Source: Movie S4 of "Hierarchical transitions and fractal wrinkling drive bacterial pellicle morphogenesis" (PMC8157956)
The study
The authors grow pellicles, which are communities of cells and extracellular matrix at a fluid-fluid interface, from Vibrio cholerae. They film how the film's shape changes over time and vary the starting cell density. The parent strain is a rugose mutant (vpvC W240R) with raised c-di-GMP that forms robust pellicles.

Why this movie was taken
It is the example for a high starting density (legend: OD600 = 3.35), to compare with lower densities. Single panel, top view of one well of a 12-well plate. The culture is in LB medium under a thin layer of sterile mineral oil, at room temperature (20 to 22 °C). There is no fluorescent marker; the surface is seen by ordinary light. The matching figure says a single lens reflex camera was used to capture the full chamber width; the legend says focus projection. The printed clock runs from 20:00 to 46:25 h, about 5 min per frame (worked out from the frame count). The matching figure gives 7 to 25 h, so the clock's zero or the exact inoculum is unsure. Scale bar 5 mm.

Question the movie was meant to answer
How does the surface of a densely seeded pellicle change over time, and does it change the same way across the well?

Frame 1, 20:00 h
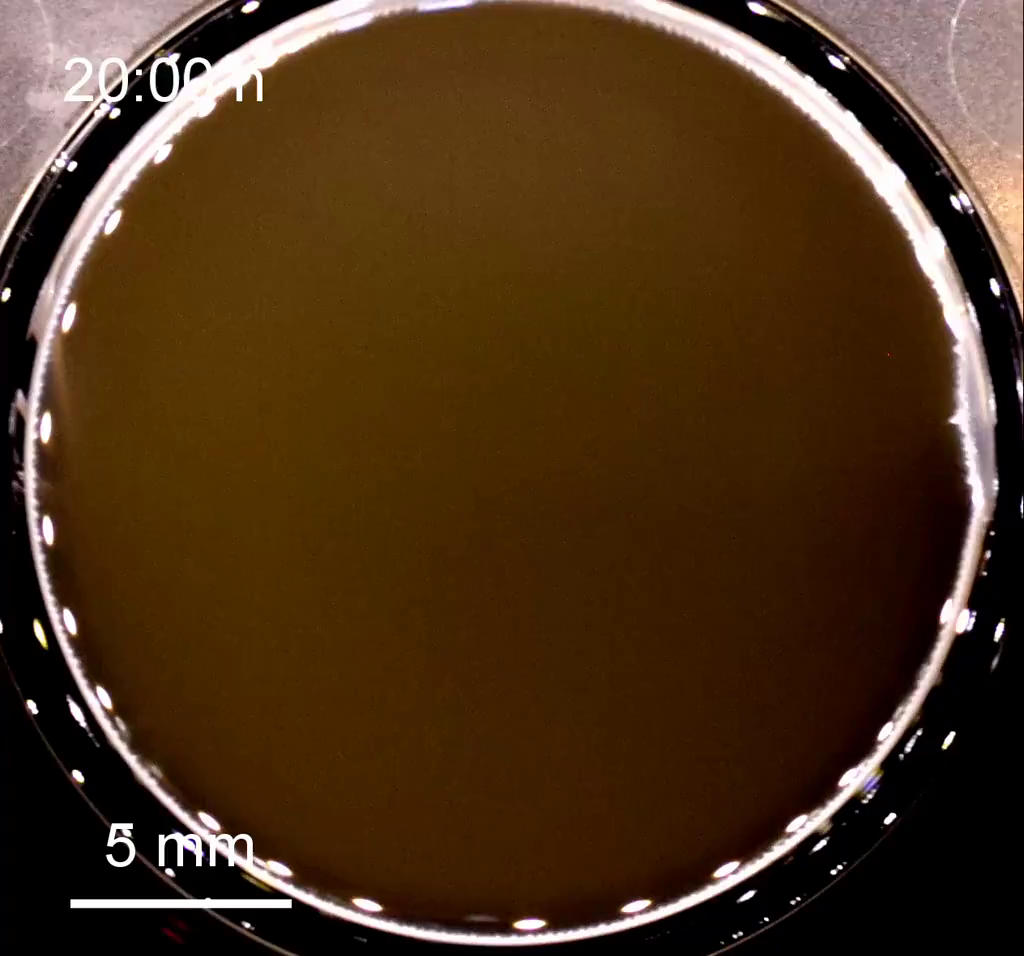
Vibrio cholerae cells have been seeded densely where LB meets a thin oil layer, an interface they can colonise into a pellicle. The rugose parent carries vpvC W240R, which raises c-di-GMP. In other work, this signal turns on Vibrio polysaccharide (VPS) and the matrix proteins RbmA, RbmC and Bap1. At a medium-oil interface, RbmC and Bap1 redundantly keep the pellicle from peeling off, while RbmA is needed for the finest wrinkling but not for the first wrinkles (PMC9561665). Cells at the top are probably favoured because oxygen reaches them through the oil. As they divide and secrete matrix, the film should try to expand, but the well wall confines it, so growth can build in-plane compression that an elastic sheet may relieve by buckling out of plane. Dense seeding should let neighbouring cells merge early into one continuous film, and the movie tests whether such a film deforms uniformly from wall to centre.

At 20:00 h the community is still essentially flat: no wrinkles, folds or separate colonies resolve across the well, although colonies only tens of micrometres wide would be missed at this magnification, and the broad shading is more likely lighting than thickness. That fits either a thin, continuous film not yet compressed enough to buckle or cells not yet linked into a sheet; a smooth surface alone cannot separate these. The ragged bright border along part of the wall may be meniscus or attached material.

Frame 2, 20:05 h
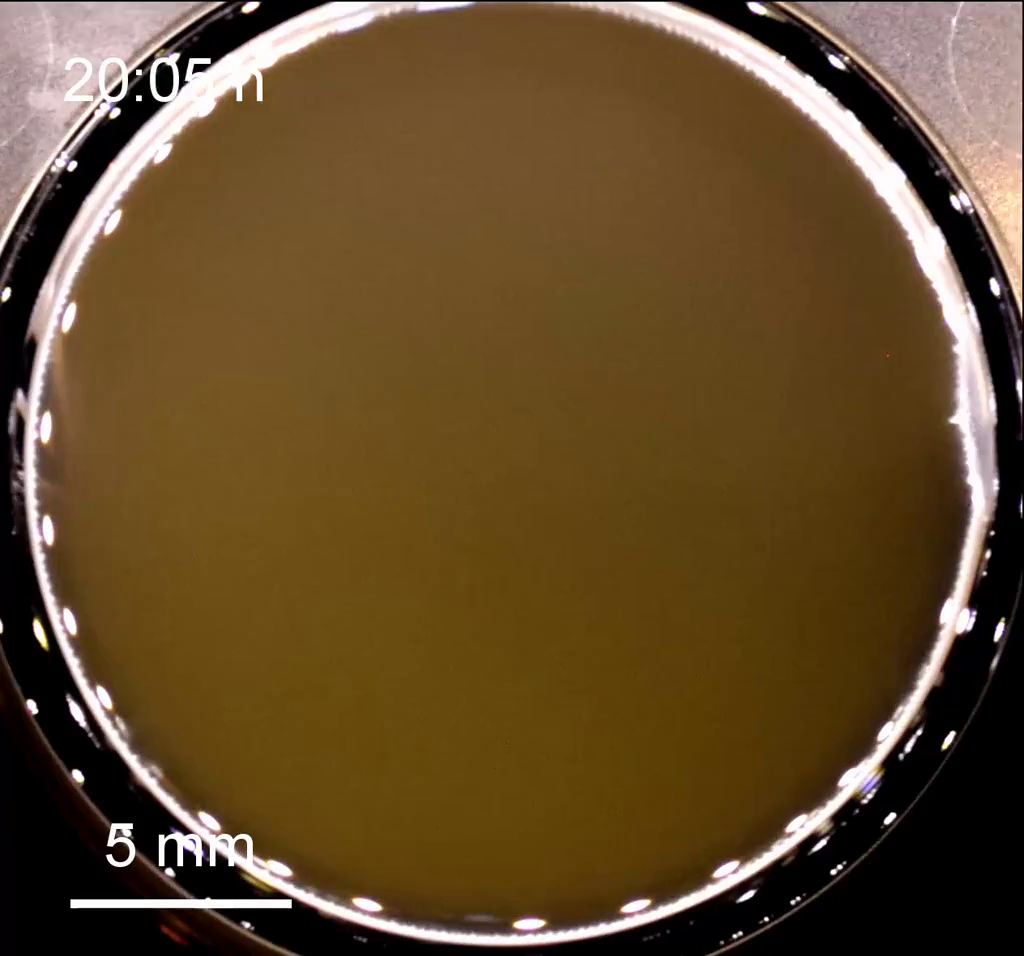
The pellicle has not visibly changed shape: its surface stays smooth from wall to centre, with no wrinkles or folds, and the ragged border at the wall keeps its outline. The community looks brighter across the whole well, but the plate rim outside the culture also brightens, so this is most likely a lighting or exposure shift rather than thickening. The dark shading on one side has largely gone with it, which supports the earlier reading that the shading was not a difference in biomass.

Five minutes is also too short for growth to explain the change. At 20 to 22 °C, V. cholerae probably needs many tens of minutes or more per doubling, so cells could add only a small fraction of new biomass and matrix. If the film is already continuous, compression is probably still building below the buckling threshold, though this surface cannot show that stress directly.

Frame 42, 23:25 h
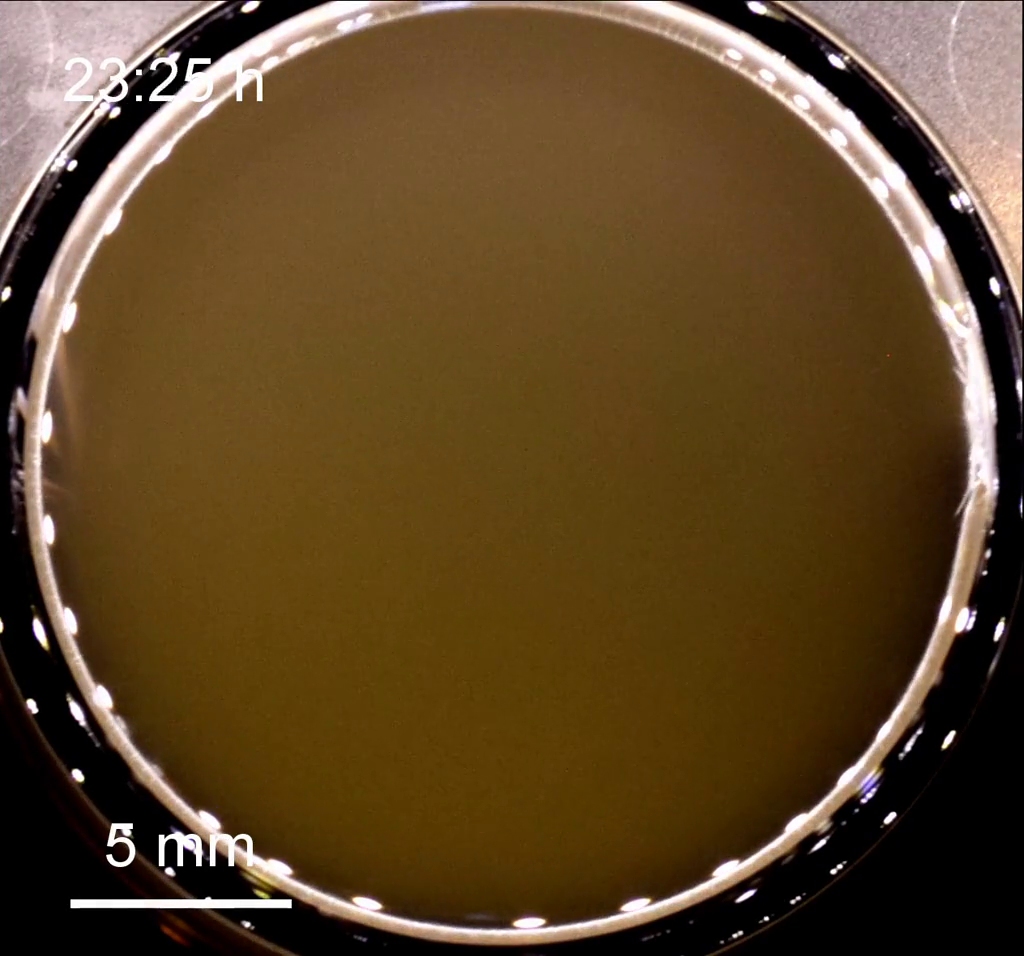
The first local change in the film is at its wall, while the interior stays flat. Over more than three hours the ragged edge of the bright border smooths into a more even band. From about 21:15 h, fine oblique streaks point inward along one short stretch of wall, and they lengthen and persist to 23:25 h.

Because that band is largely light reflected from the curved meniscus, its gradual change probably means the interface there is being reshaped. A stiffening film pinned to the wall could do this, with the streaks as small edge creases, but slow settling or creep of the oil and medium could too. The smoothing makes attached clumps a less likely cause of the earlier raggedness.

Cells have had time to add biomass and matrix, yet no wrinkles resolve from wall to centre. Any compression has probably not yet passed the buckling threshold across the sheet. A faint fine grain in the interior is too close to image noise to count as texture.

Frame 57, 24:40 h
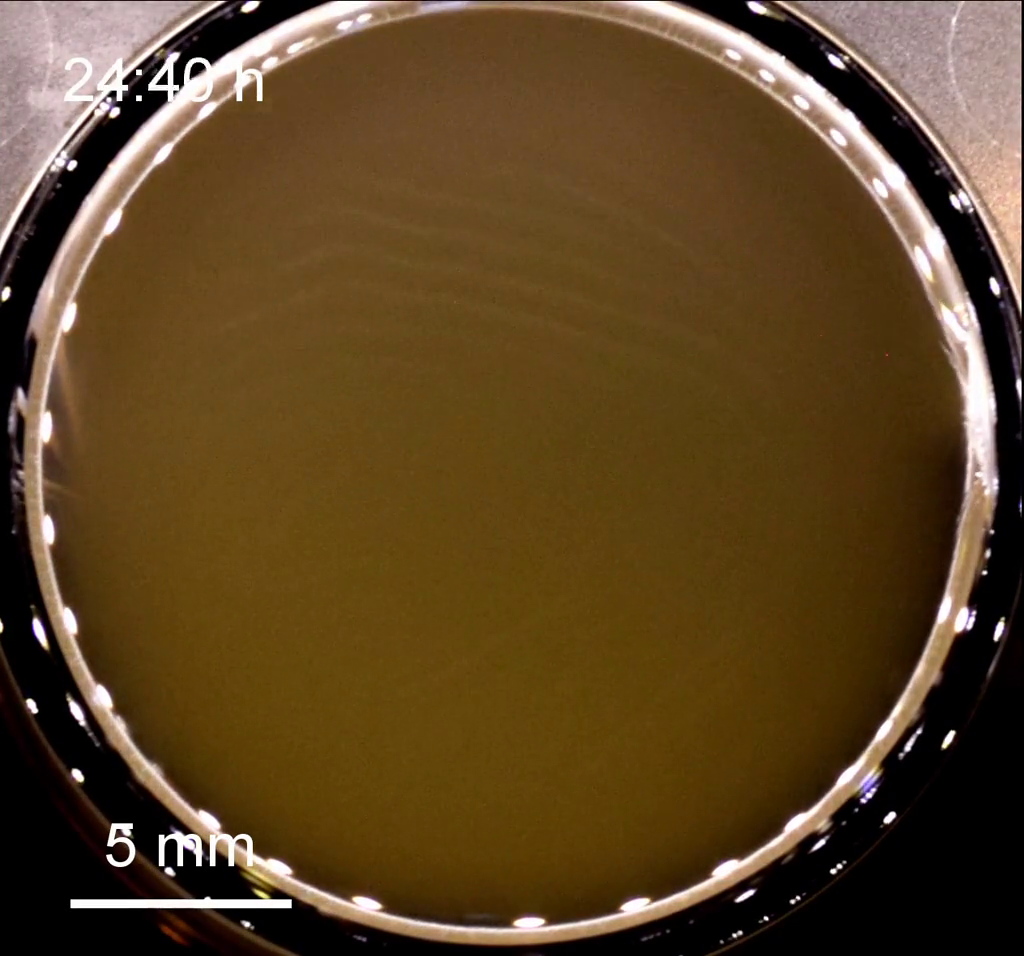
The pellicle now begins to buckle: cells and matrix have linked into a sheet that can carry compression over long distances. Faint parallel bands appear in one half of the interior at about 24:00 h, then sharpen into gently curved wrinkles by 24:30 to 24:40 h. Some run for roughly 10 mm, with about 0.8 mm between neighbours.

The group of wrinkles holds its place, but its members do not: from about 24:15 h the crests shift by roughly 0.4 mm, half a spacing, in every five-minute step. A hop of half a spacing leaves the direction open. Local growth is probably too slow to carry crests so fast, so the young film may be drifting on slow currents in the liquid, or the wrinkles may be running through it as a wave.

Continued growth within the fixed wall probably helped push the film past its buckling threshold, and drag from moving liquid could add to the compression. The regular spacing would then balance the sheet's resistance to bending against the cost of displacing fluid. Parallel wrinkles suggest that compression is greatest across them, roughly between the nearby wall and the centre.

Wrinkling is not uniform: the opposite half shows only very faint oblique bands. Thickness or stress may differ, but oblique lighting could also hide ridges there. The clear wrinkles start millimetres from the wall, so the earlier edge streaks do not appear to have spread inward to seed them.

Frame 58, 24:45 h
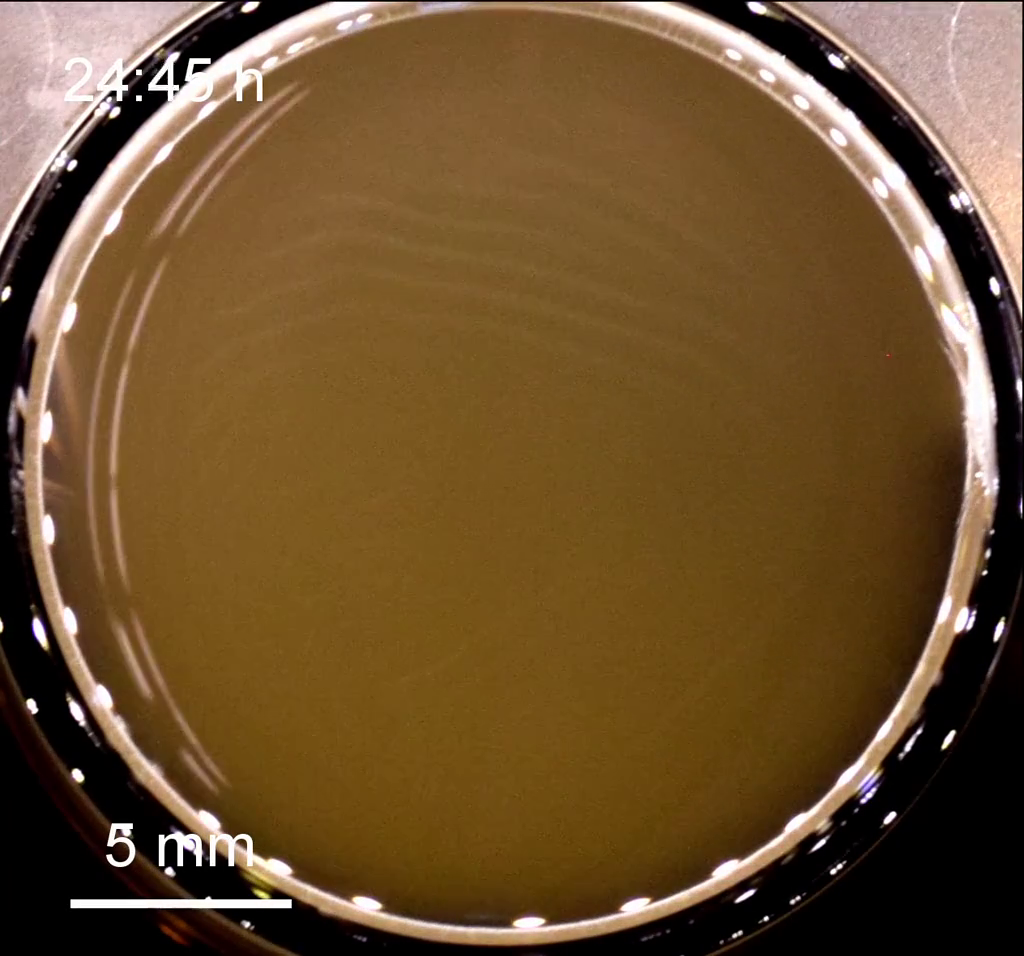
The pellicle's wrinkles keep travelling. In these five minutes the whole group stays in the same half of the interior, but its bright crests move by about 0.35 mm, a little under half a spacing. The same step occurs in the preceding intervals, when the light hardly changed, so lit flanks switching sides do not explain it: either the film itself or the wave pattern in it is moving. A step so close to half a spacing still does not fix the direction.

The paired arcs that appear a few millimetres inside one side of the wall are most likely reflections of a newly lit lamp. They arrive complete in one interval, run smoothly alongside the wall in matching broken segments, and coincide with brightening across the well. Cells and matrix grow too slowly to build two such long folds in five minutes. A sudden buckling snap could be that fast, but it would not readily explain the matched breaks or the brightening. If the arcs are reflections, they show a smooth, curved surface near the wall, perhaps the oil, and say little about stress in the film beneath.

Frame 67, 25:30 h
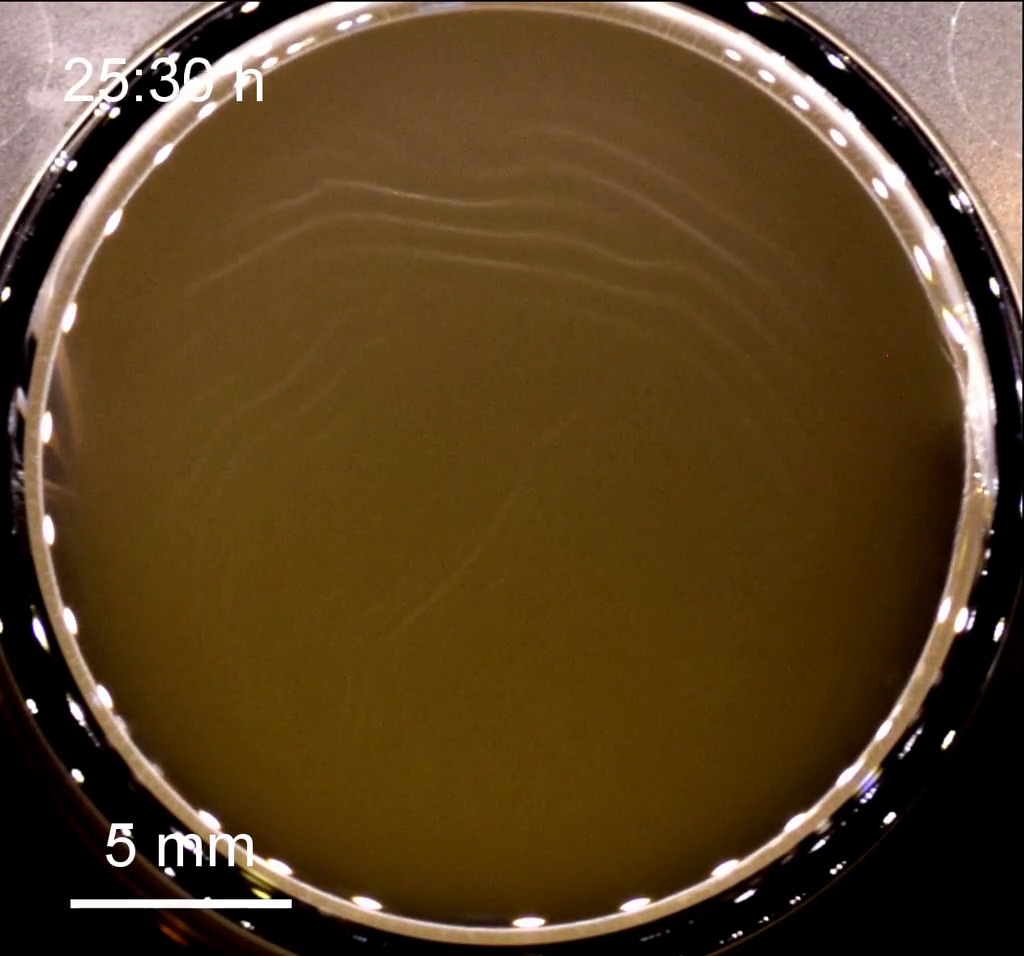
The pellicle buckles more deeply and over a wider area while its wrinkles travel toward the wall. The first wrinkles sharpen and lengthen, some now running well over 10 mm, and bends develop along them. As a crest nears the wall it fades and another appears further in. The movement slows from about 0.35 to 0.25 mm per five minutes, which lets single crests be followed outward, and the spacing tightens from about 0.8 to 0.7 mm. That fits a film being packed together toward the wall, whether by its own growth, by liquid dragging it, or both; a wave running through a stationary sheet remains possible.

Buckling also reaches new regions. Oblique wrinkles become clear on one flank by 25:10 h and also move outward, and a long diagonal ridge crosses the centre by 25:30 h. The outer wrinkles curve roughly with the wall, which fits compression directed mainly inward, but the bends and central ridge suggest that stress direction varies locally. The opposite half stays largely smooth, possibly thinner or less compressed, though lighting may hide ridges.

The paired arcs vanish between 24:55 and 25:00 h as the well dims, supporting the reflection reading, while the travelling crests continue unchanged.

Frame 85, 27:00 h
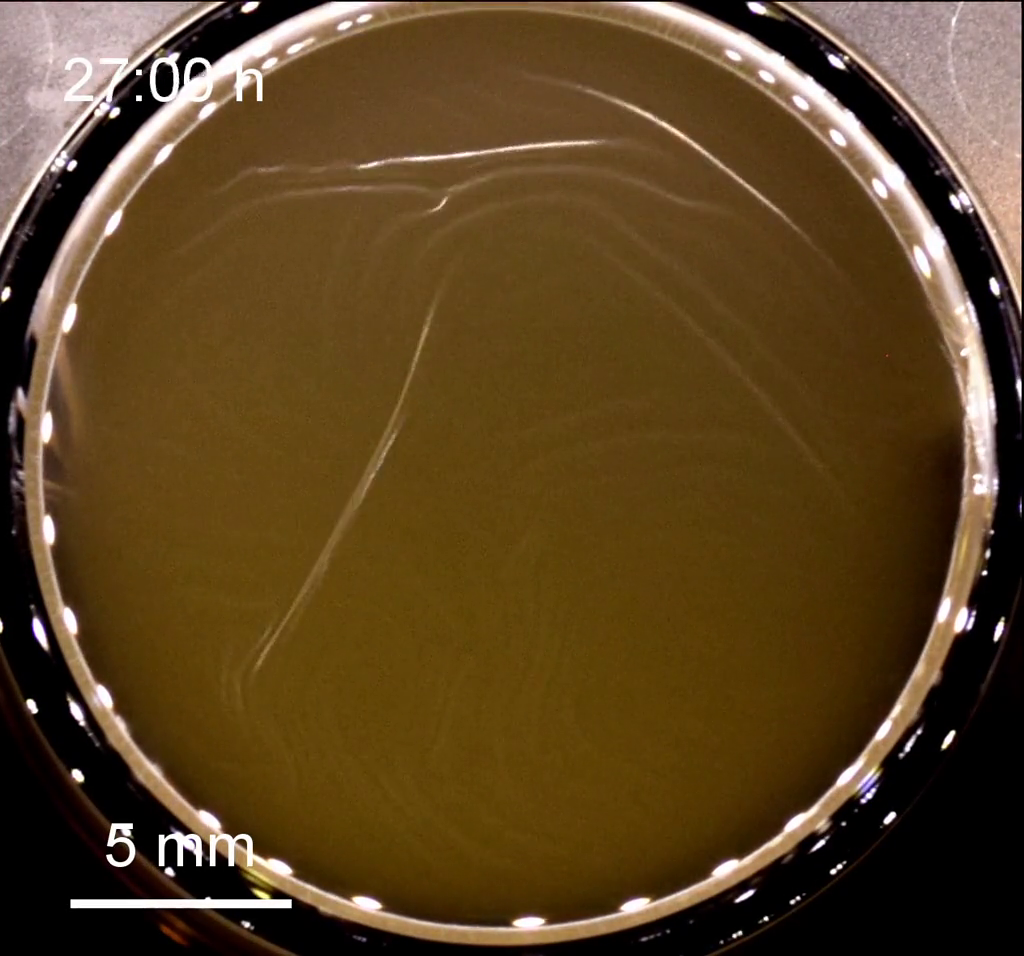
The pellicle passes from even wrinkling to localised folding: a few ridges take up much of the compression while some neighbours fade. From 26:00 h, single segments turn narrow and bright, as steep flanks would. The central ridge lengthens to about 10 mm and shows a close double line by 26:45 h, perhaps the two sides of a steepening fold. In other thin films on fluid, deep folds can draw in length from nearby wrinkles, flattening them.

The outward travel continues. The central ridge moves about 3 mm toward one flank, near 0.25 mm every five minutes, and the outer ridges move toward their nearby wall at a similar pace. A single long fold that shifts like this was probably carried with the film rather than being one crest of a passing ripple, so liquid flow or uneven expansion is the likelier cause.

Near the wall the travel is broken by a sudden handover: between 26:30 and 26:35 h the bright outer ridge fades, and its neighbour about 0.5 mm further in becomes the main fold. A ridge jammed against the edge may give up its slack to the next one. A sharp kink where ridges meet at 27:00 h suggests patterns are again being forced together.

Faint nested curves now occupy the previously smooth half, so it probably buckles later or more shallowly.

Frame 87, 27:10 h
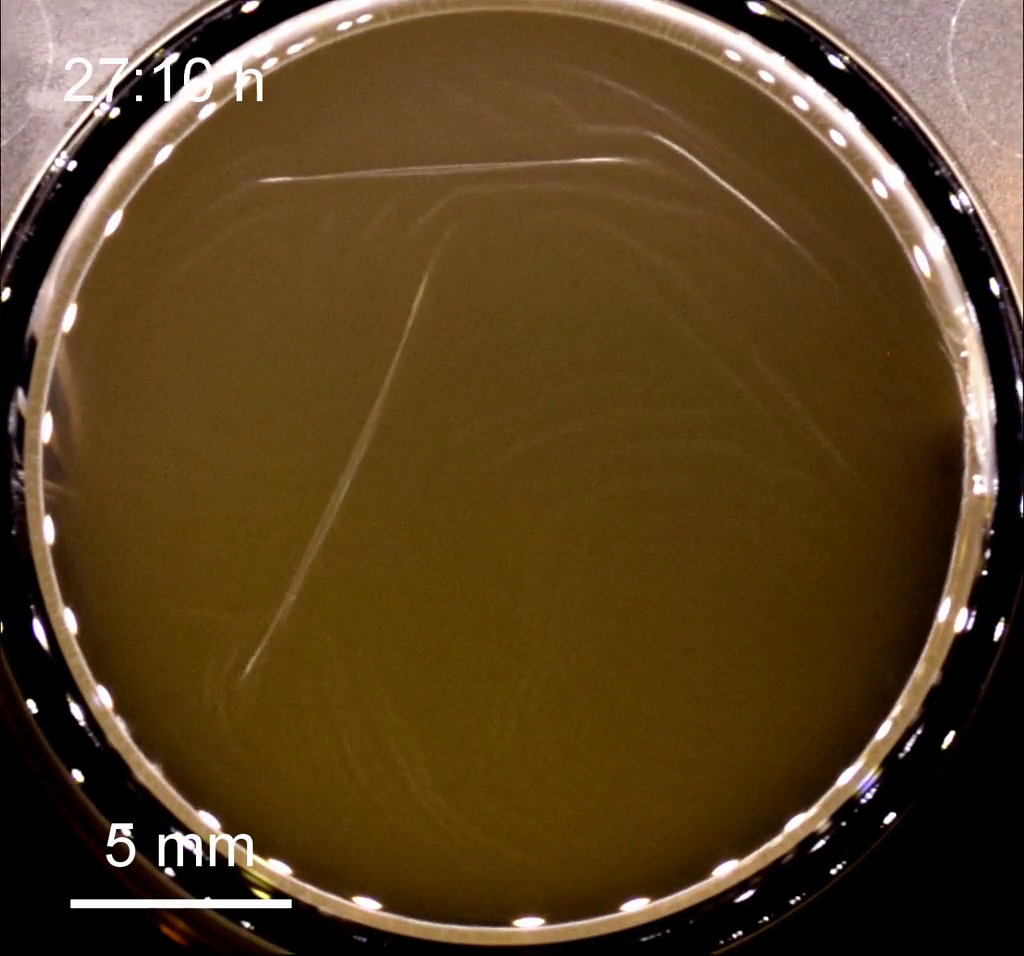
The pellicle rearranges too quickly for growth to drive it directly: its cells and matrix seem to release stored compression as a connected elastic sheet. By 27:05 h, within five minutes, the uneven ridge nearest the wall becomes a straight fold about 9 mm long, while its kinked neighbour disappears. The fold lies partly between their former positions, so the two probably merged or one drew in the other's slack, much as at 26:35 h. The close double line along it could mark its two flanks.

The long arc near the wall first splits into two faint lines, then a bright segment sharpens on the inner side, meeting the straight fold at an angle. Travel toward the wall is thus interrupted by inward jumps where ridges crowd together. It does not stop everywhere: the central ridge keeps its earlier pace, its middle moving about 0.5 mm further toward the flank as it loses its bend, while its lower end hardly moves.

The opposite half keeps only shallow nested wrinkles, so folding remains uneven. The paired reflections return for 27:05 h alone and have no part in the change, which persists after they go.

